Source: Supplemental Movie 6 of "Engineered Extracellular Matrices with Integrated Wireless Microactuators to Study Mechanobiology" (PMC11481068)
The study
The authors build suspended networks of electrospun methacrylated dextran (DexMA) fibers, glue a small magnetic nickel actuator into each network, and turn it with a rotating external magnetic field to deform the fibers locally while imaging cells.

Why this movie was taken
It belongs to the tests of whether local loading of the matrix influences cell migration. NIH-3T3 fibroblasts were seeded on fibers coated with the cell-adhesive peptide RGD and incubated for 6 h before recording. The magnetic field is rotated 90° clockwise at 0.1 rad/s; the comparison in the paper is networks left unactuated. Single-panel, phase-contrast view with no fluorescent marker: the black block is the actuator, the thin lines are fibers, and the network spans a well with a rigid perimeter. The printed clock runs from 00:00 to 06:00 h; the text gives 15 min intervals, but 73 frames suggest about 5 min. Scale bar 100 µm.

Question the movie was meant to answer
Does turning the actuator affect how the fibroblasts move and, if so, where and when?

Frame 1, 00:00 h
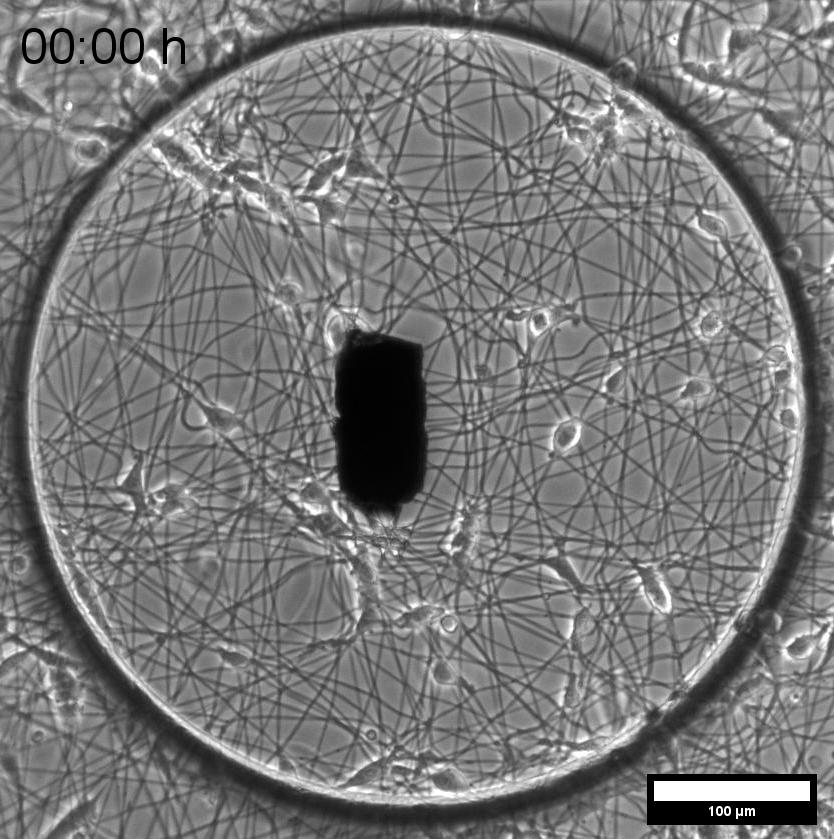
NIH-3T3 fibroblasts are living here on a suspended web of DexMA fibers, which they grip through integrins that bind the RGD coating. In other fibrous matrices, fibroblasts extend protrusions along fibers, mature their adhesions under load, and pull with actomyosin; where fibers are compliant, this traction gathers them into bundles and tenses paths that neighbouring cells can sense.

Six hours after seeding, the cells are attached but unevenly spread. Some are still compact and phase-bright, several of them on the open mesh beside the actuator, while others are spindle-shaped or branched along fibers. Groups of cells sit where fibers converge, at one end of the actuator and in a cluster between the opposite end and the rim. Straight fibers fan from that cluster toward the actuator, so these cells are probably already recruiting and tensing matrix, although electrospinning or the glued block could also have arranged those fibers. Other fibers are wavy, suggesting slack.

Turning the nickel block should pull some fibers taut and loosen others, most strongly near it because the rim is fixed. The test is whether cells there alter their protrusion, traction or migration. A single frame shows no motion, so this is the baseline, and it is already mechanically uneven before any turn is visible.

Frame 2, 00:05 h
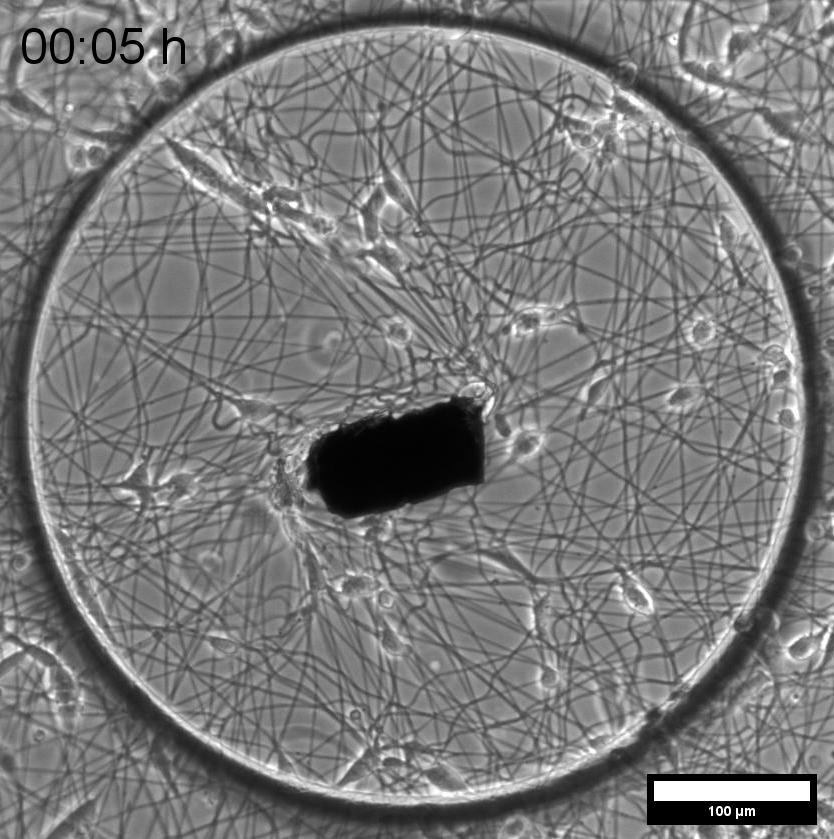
The network has been loaded by the magnet, and the fibroblasts have been carried with it rather than having migrated. The actuator has turned about 75° clockwise, with its center also displaced by nearly 30 µm; at 0.1 rad/s even a full 90° takes about 16 s. Cells riding its ends are carried roughly 90 µm and others nearby by tens of micrometres, much farther than 3T3 cells usually crawl in five minutes. Its stopping short of 90° probably reflects elastic resistance from the fibers.

Strain is uneven. Fibers between the rim cluster and the swept end are drawn into a taut, aligned bundle, and others splay tightly from the opposite end, while fibers along one flank and beside the bundle have buckled. Cells near the rim barely shift, but the pull reaches the distant cluster, so load travels along particular fiber paths as well as falling with distance.

Cells riding the block's ends remain with it, so their adhesions apparently held. Stretch may now be loading integrins and talin, but no active response is distinguishable yet.

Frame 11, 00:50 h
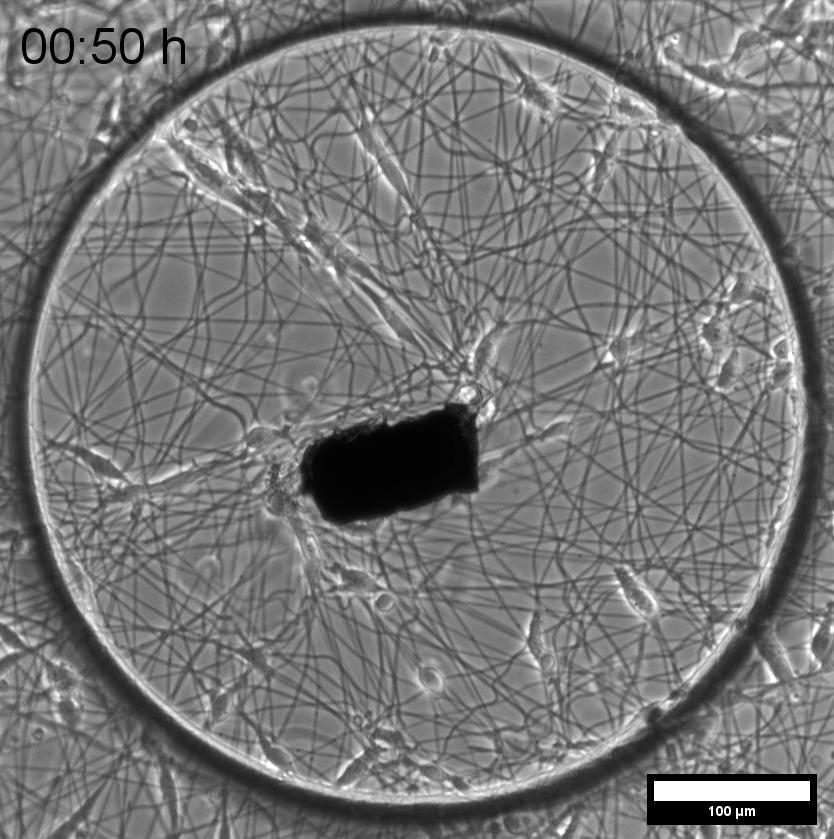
The fibroblasts are now responding actively: with the actuator turning no further and drifting only about 6 µm, they spread, elongate and crawl along the fibers. Within 15 min of the turn, a cell beside the swept end stretches out along fibers; a neighbour appears to meet it, and by 00:40 they have separated, leaving one cell drawn up to the block and the other star-shaped farther out. On the taut bundle, a spindle from the rim cluster lengthens toward the same end. Between 00:30 and 00:35 a rounded cell hanging beside the bundle attaches to it, flattens and becomes its innermost spindle, so the tautened track recruits a cell as well as guiding those already there. A compact cell by the short face moves in and flattens against it. Toward the opposite end, cells and fibers now form a straight dense band, probably gathered by actomyosin traction, and the block drifts that way as the band forms.

The pull does not simply attract every cell. A branched cell narrows along a track leading to the actuator, yet shifts rimward, and distant cells regroup near the rim. Tension therefore probably sets the axis of movement through contact guidance and reinforced adhesions more than its direction. Ordinary spreading could contribute, and this movie has no unloaded control.

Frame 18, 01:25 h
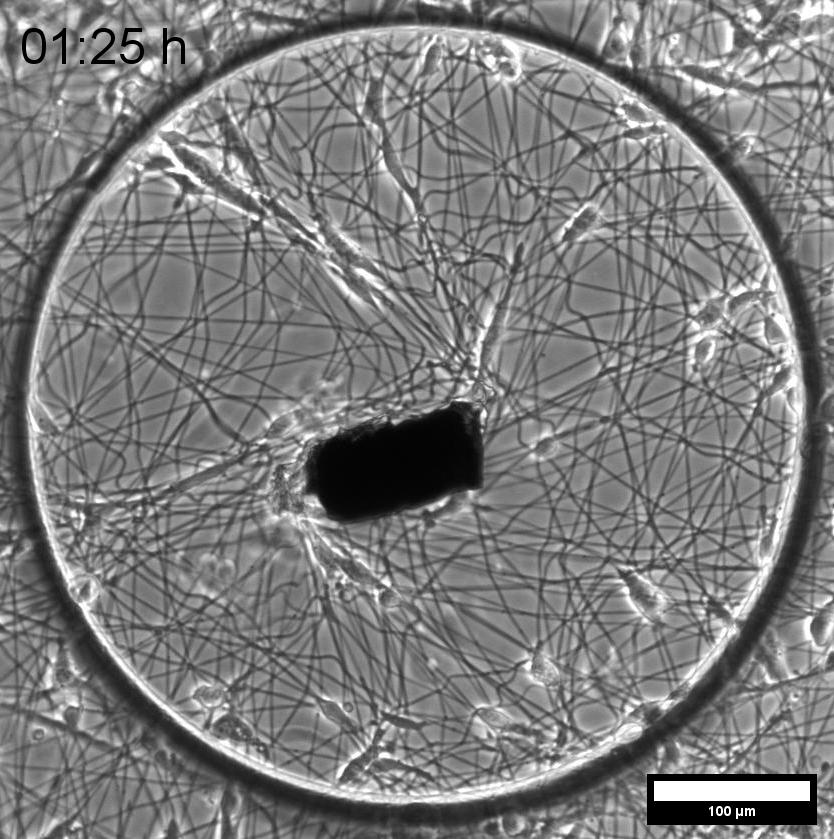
The fibroblasts keep reorganising although the actuator barely moves, so the continuing activity is theirs. At the swept end, a cell elongates into a spindle along fibers that lead outward, while a cell nearer the rim migrates about 40 µm inward until the two lie nearly in line. The spindle's traction may be tensing their shared track, though contact guidance alone could align them.

Elsewhere polarity reverses. The star-shaped cell that had parted from the swept-end cell crawls outward to join the cluster at the rim, and a rounded cell in the open mesh spreads, elongates and also moves rimward. The spindle at the short face retracts, and the bundle cells make no clear further advance. This supports tension setting an axis rather than a single direction.

As cells leave the rimward part of the dense band at the opposite end, its outer fibers splay, but an elongated cell still spans the rest. The block shifts only about 2 µm away from it, consistent with a small loss of traction there, though pull from the swept-end cells could contribute.

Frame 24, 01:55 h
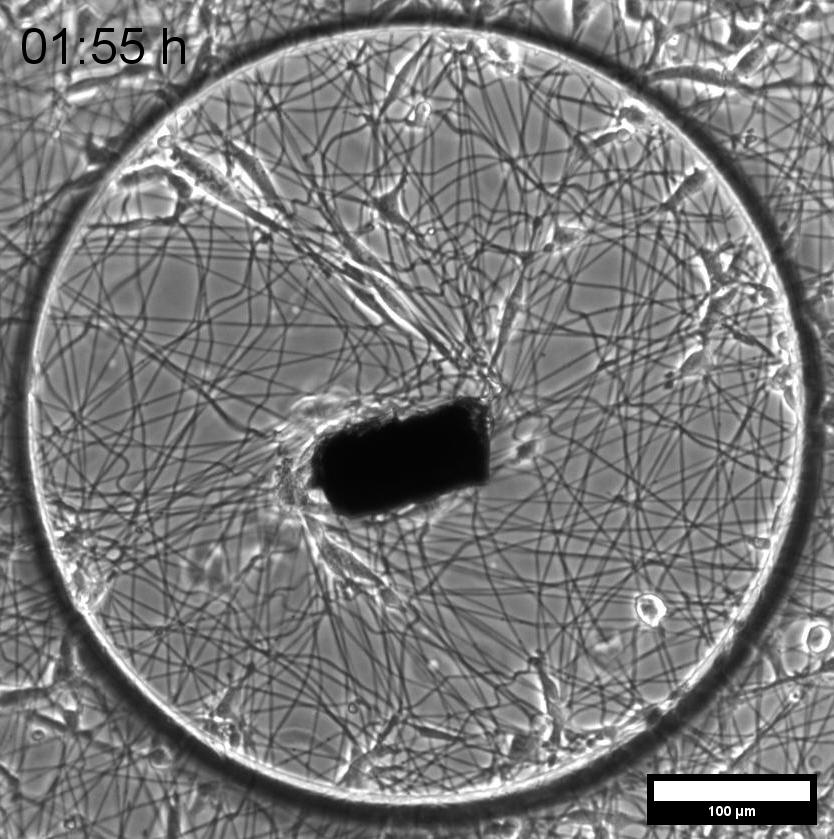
The fibroblasts on the magnet-tautened bundle resume the inward advance that had stalled. The leading spindle gains roughly 30 µm toward the swept end in half an hour, a crawling rate, with others behind it still aligned along the bundle. At the opposite end, the dense band gives way between 01:35 and 01:40: the cell spanning it vanishes from the track, a round cell appears against the block, and the fibers relax into a fan. In the same five minutes the block steps about 4 µm toward its swept end, as expected if that cell's counter-pull was lost; only part of the bundle cells' advance can be passive carriage.

On the wavy fibers beside the bundle, a long spindle separates from its rimward neighbour and shortens into a multipolar cell within about 20 min. With little directional tension, competing protrusions probably replace a single axis. Past it, the inward-moving cell reaches the swept-end spindle's outer tip, and the small cell off the short face edges closer to the block.

A cell in the lower-tension mesh abruptly rounds up at the end, either entering mitosis or losing adhesion. Another cell moves rimward, so inward movement remains local.

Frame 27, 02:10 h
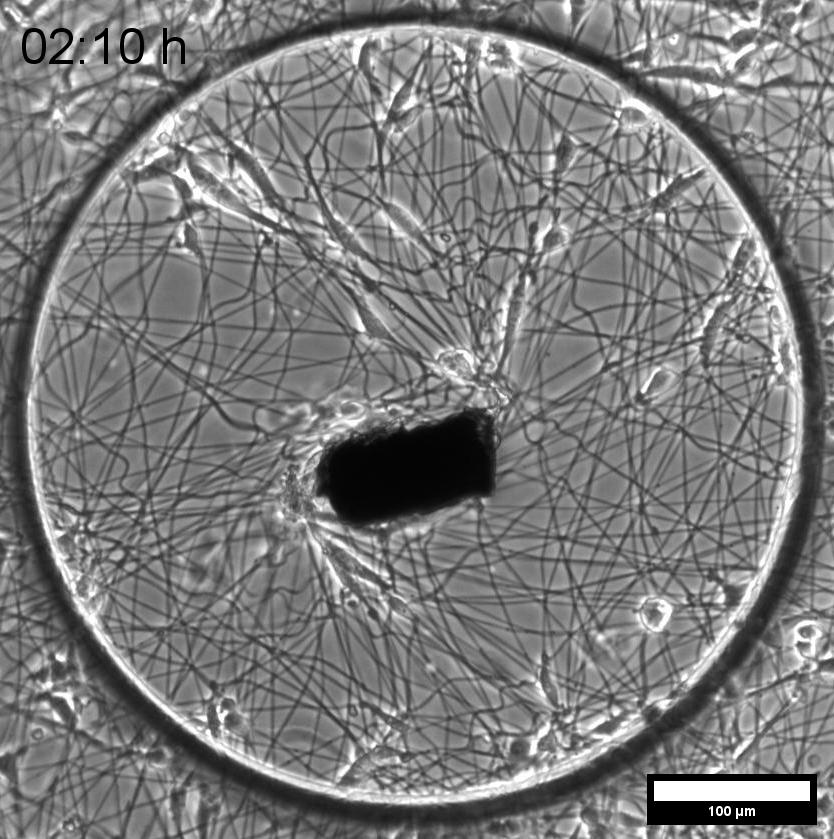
A bundle fibroblast completes its run to the swept end, apparently by rear release more than steady crawling. It shares the taut bundle with a close neighbour until 02:00, then surges roughly 35–40 µm in five minutes and compacts into a phase-bright cell beside the block, while the neighbour stays behind. Stored tension probably recoiled its tail as rear adhesions failed; overlap makes exact cell identity less certain. The bundle then splays, and the block shifts about 7 µm away from the rim cluster along the line of the bundle, as expected if cell traction was adding to magnetic strain.

The multipolar cell beside the bundle becomes a spindle parallel to it and moves inward, so its earlier state was a brief repolarization, not lasting indecision from low tension. On the opposite flank, a cell leaves the rim group, advances about 25 µm inward and compacts, so inward movement is not confined to the tautened tracks.

The rounded cell in the mesh stays undivided, leaving mitosis unresolved; another beyond the rim becomes a doublet, consistent with division.

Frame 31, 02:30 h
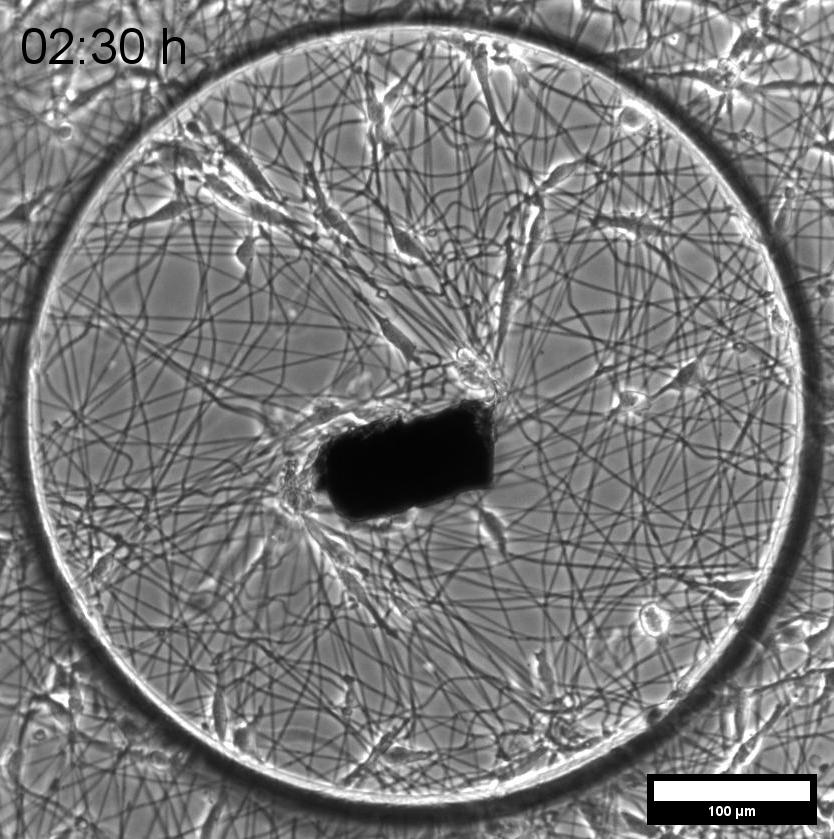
The trailing bundle fibroblast is now advancing under its own traction, gaining about 20 µm toward the swept end while the block moves about 4 µm the opposite way, toward the rim cluster. Passive carriage cannot explain that, so the cells there have probably re-tensed the tracks after the earlier recoil. The cell that had surged inward packs against the block's end.

The spindle beside the bundle abruptly collapses by 02:15, then re-extends and is elongated again by 02:30, consistent with lost adhesions followed by rebuilt polarity on the same axis.

Inward movement is now widespread. On the opposite flank, the compact cell creeps about 20 µm inward, and a long cell near the rim appears to jump inward between 02:20 and 02:25, probably as its rear releases. Others leave the rim on both sides of the bundle. Yet one cell emerges from the block's long flank and crawls outward. Local magnetic tension alone therefore explains inward migration poorly; random motility or cell-generated tension could contribute.

The rounded mesh cell remains undivided.

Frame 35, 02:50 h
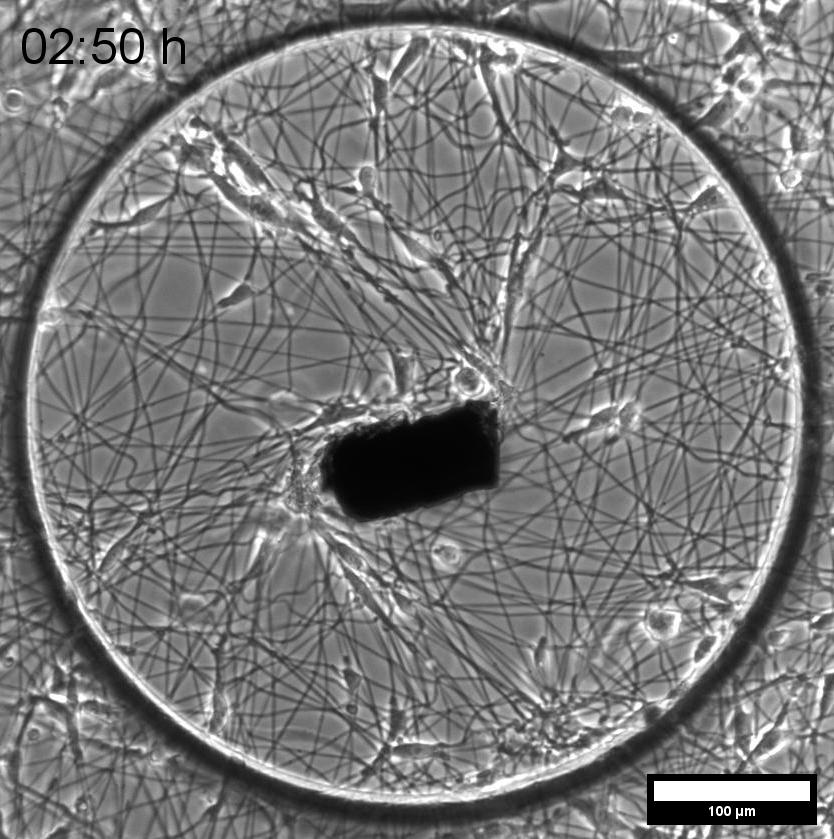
The fibroblasts keep gathering toward the block, but this is not simply migration along magnet-tautened tracks. The trailing bundle cell leaves the bundle by 02:40 and settles against the block's long flank. The block drifts about 4 µm away from the rim cluster, as expected if that cell no longer loads the bundle, while a cell behind it elongates along the tracks.

Beside the swept end, two separate cells meet and overlap; the outer one moves about 30 µm inward and the pair compacts. Their merging suggests they steer by each other's contact or traction, since both were off the bundle. Near the rim, a newly spread cell and a neighbour are linked by straightened fibers, probably pulled by the cells themselves.

Adhesion is labile: the opposite-flank cell rounds, then respreads farther inward as a second cell catches up and overlaps it, whereas the outward-crawling cell turns, stalls and rounds up. One swept-end cell also rounds. A round rim cell becomes a doublet at 02:40, probably dividing; the mesh cell, round for 55 min, has not.

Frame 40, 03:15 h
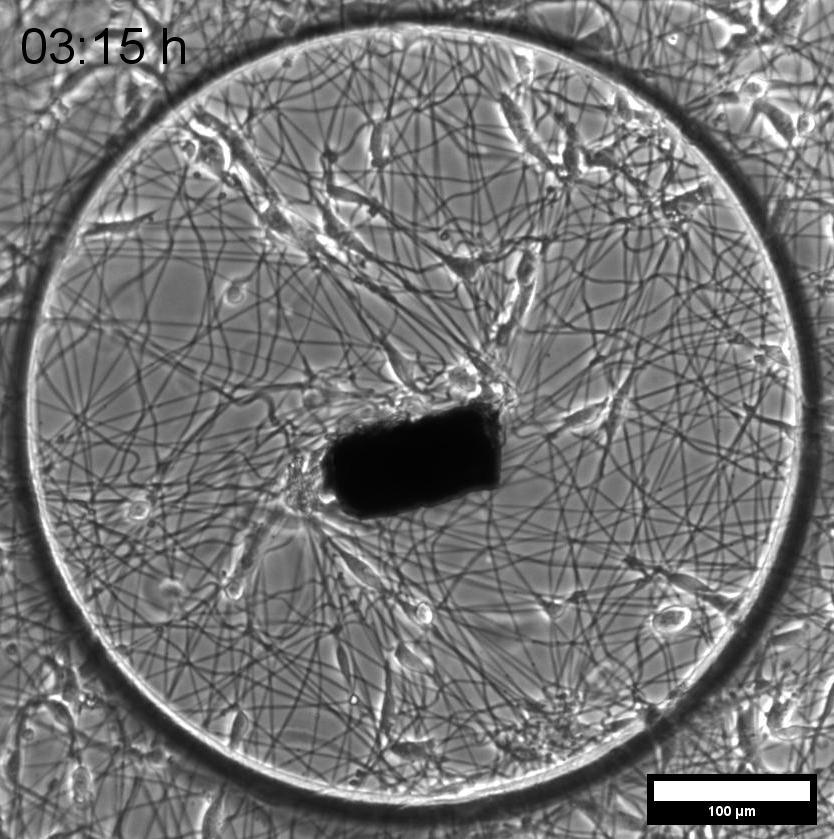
The fibroblasts are redistributing traction through cycles of adhesion and release while the actuator holds nearly still, so new magnetic strain is unlikely to be driving this. The swept-end pair contracts between 02:55 and 03:05 as its taut link to the branched outer cell gives way, then elongates again and shifts about 20 µm outward. Its inward gathering was therefore temporary, which weakens the idea of sustained mutual attraction.

Beside the bundle, a spindle advances about 25 µm inward and becomes triangular, with straight fibers running from its corners, as if it were pulling on several tracks at once. A compact cell farther out elongates and joins the bundle's flank within minutes. The cell against the block stretches back toward bundle fibers, while spindles at the opposite end extend outward along the fan.

On the sparse mesh between the bundle and the opposite end, a cell rounds, respreads and rounds again without net progress, perhaps from unstable anchorage. Off the short face, by contrast, the two overlapping cells stay spread and elongate in different directions. The large mesh cell is oval but undivided after 80 min, making ordinary mitosis less likely than lost adhesion or mitotic delay.

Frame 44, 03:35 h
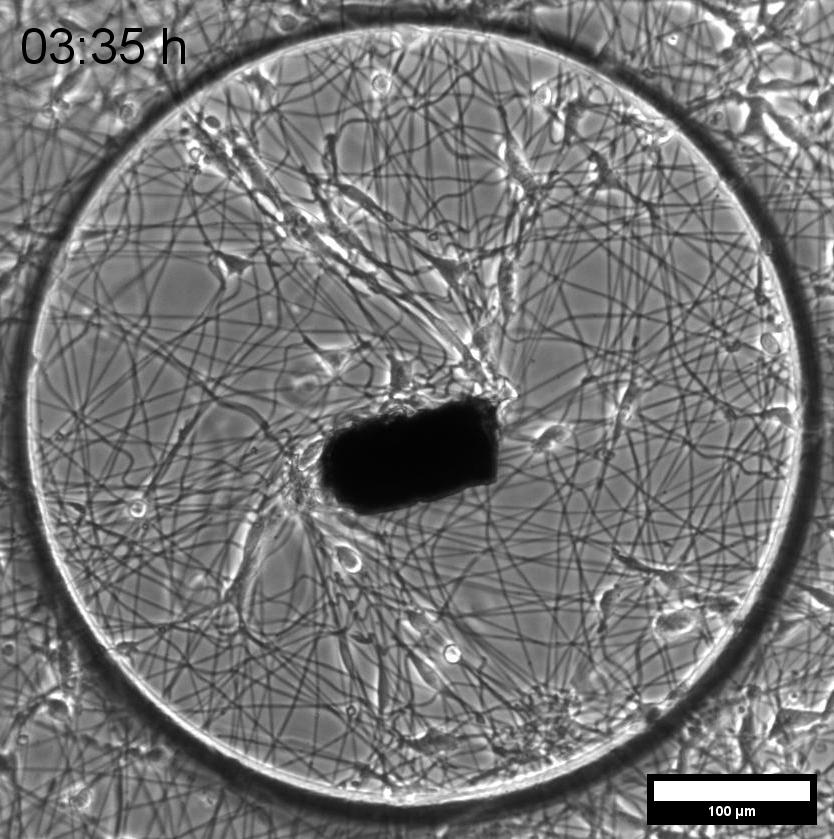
The fibroblasts are rebuilding traction on the bundle and at the swept end. The phase-bright cell packed against the block's corner respreads by 03:25 and becomes a long spindle reaching back along the bundle; its loose fibers draw together into a denser strand, and over the next ten minutes the block moves about 7 µm toward the rim cluster. Actomyosin pulling probably reels the fibers in, so elongation here loads the matrix even without inward migration.

The swept-end pair separates, its outer cell moving outward. Between 03:25 and 03:30 the fiber junction beyond it shifts roughly 25 µm sideways, and a straight strand links it to the outer cell: the lost connection has re-formed, probably as a competing anchor released.

Elsewhere adhesion fails and recovers. A spindle near the rim recoils about 40 µm rimward and rounds within five minutes, a fan spindle shortens from 03:30 into a smooth, phase-bright round cell, and a rounded flank cell respreads into a triangle. Near the short face, another cell leaves its neighbour, compacts and moves inward. The mesh cell remains undivided at 100 min but is flattening, its bright halo nearly gone.

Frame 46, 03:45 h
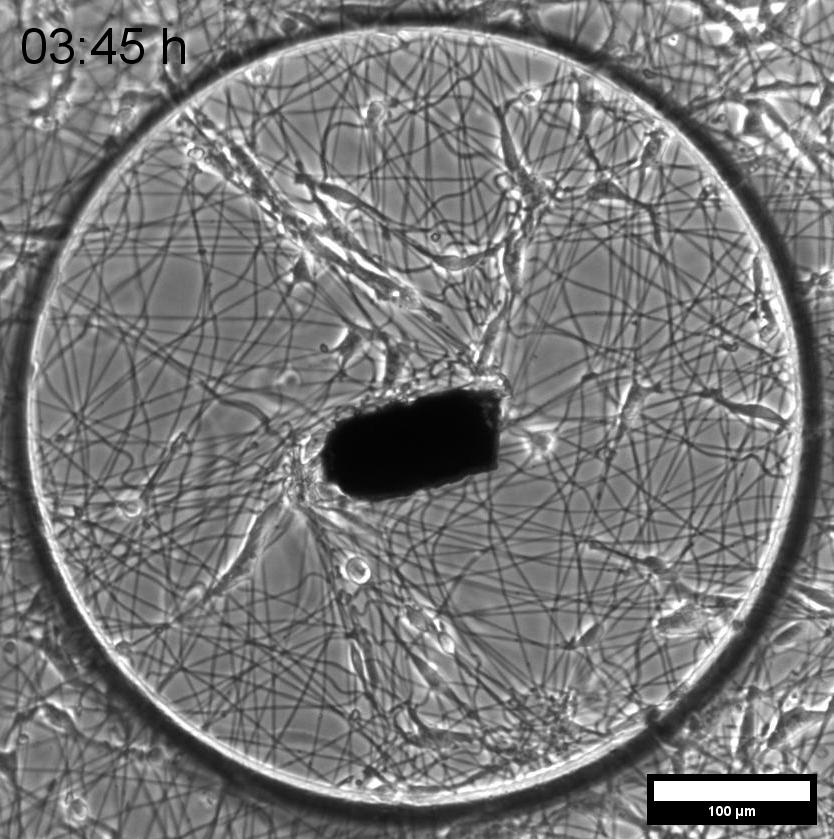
The bundle fibroblast has lost its hold at the swept end. By 03:40 its inner tip has recoiled about 60 µm rimward into a blunt, phase-bright end, leaving the fibers near the block splayed. By 03:45 a thin process reaches back inward, so the bundle axis probably still guides it.

The block nevertheless shifts about 7 µm toward the bundle side. Its position therefore reports the balance of several pulls, making my earlier attribution of drift to bundle traction too simple. Swept-end cells may still be pulling that way, and by 03:45 the spindle at the opposite end drops one fiber branch and straightens along another, perhaps weakening the counter-pull.

The triangular cell beside the bundle becomes an arched spindle toward the outer swept-end strand, and fibers between it and the block go slack. The flank triangle jumps about 40 µm to the bundle in five minutes, probably by recoil. The short-face cell spreads into a star, while a rim cell extends inward. The large mesh cell has respread into a flat, polygonal cell without dividing, 110 min after it rounded, so a lost and rebuilt adhesion or an abandoned mitosis fits better than a completed one.

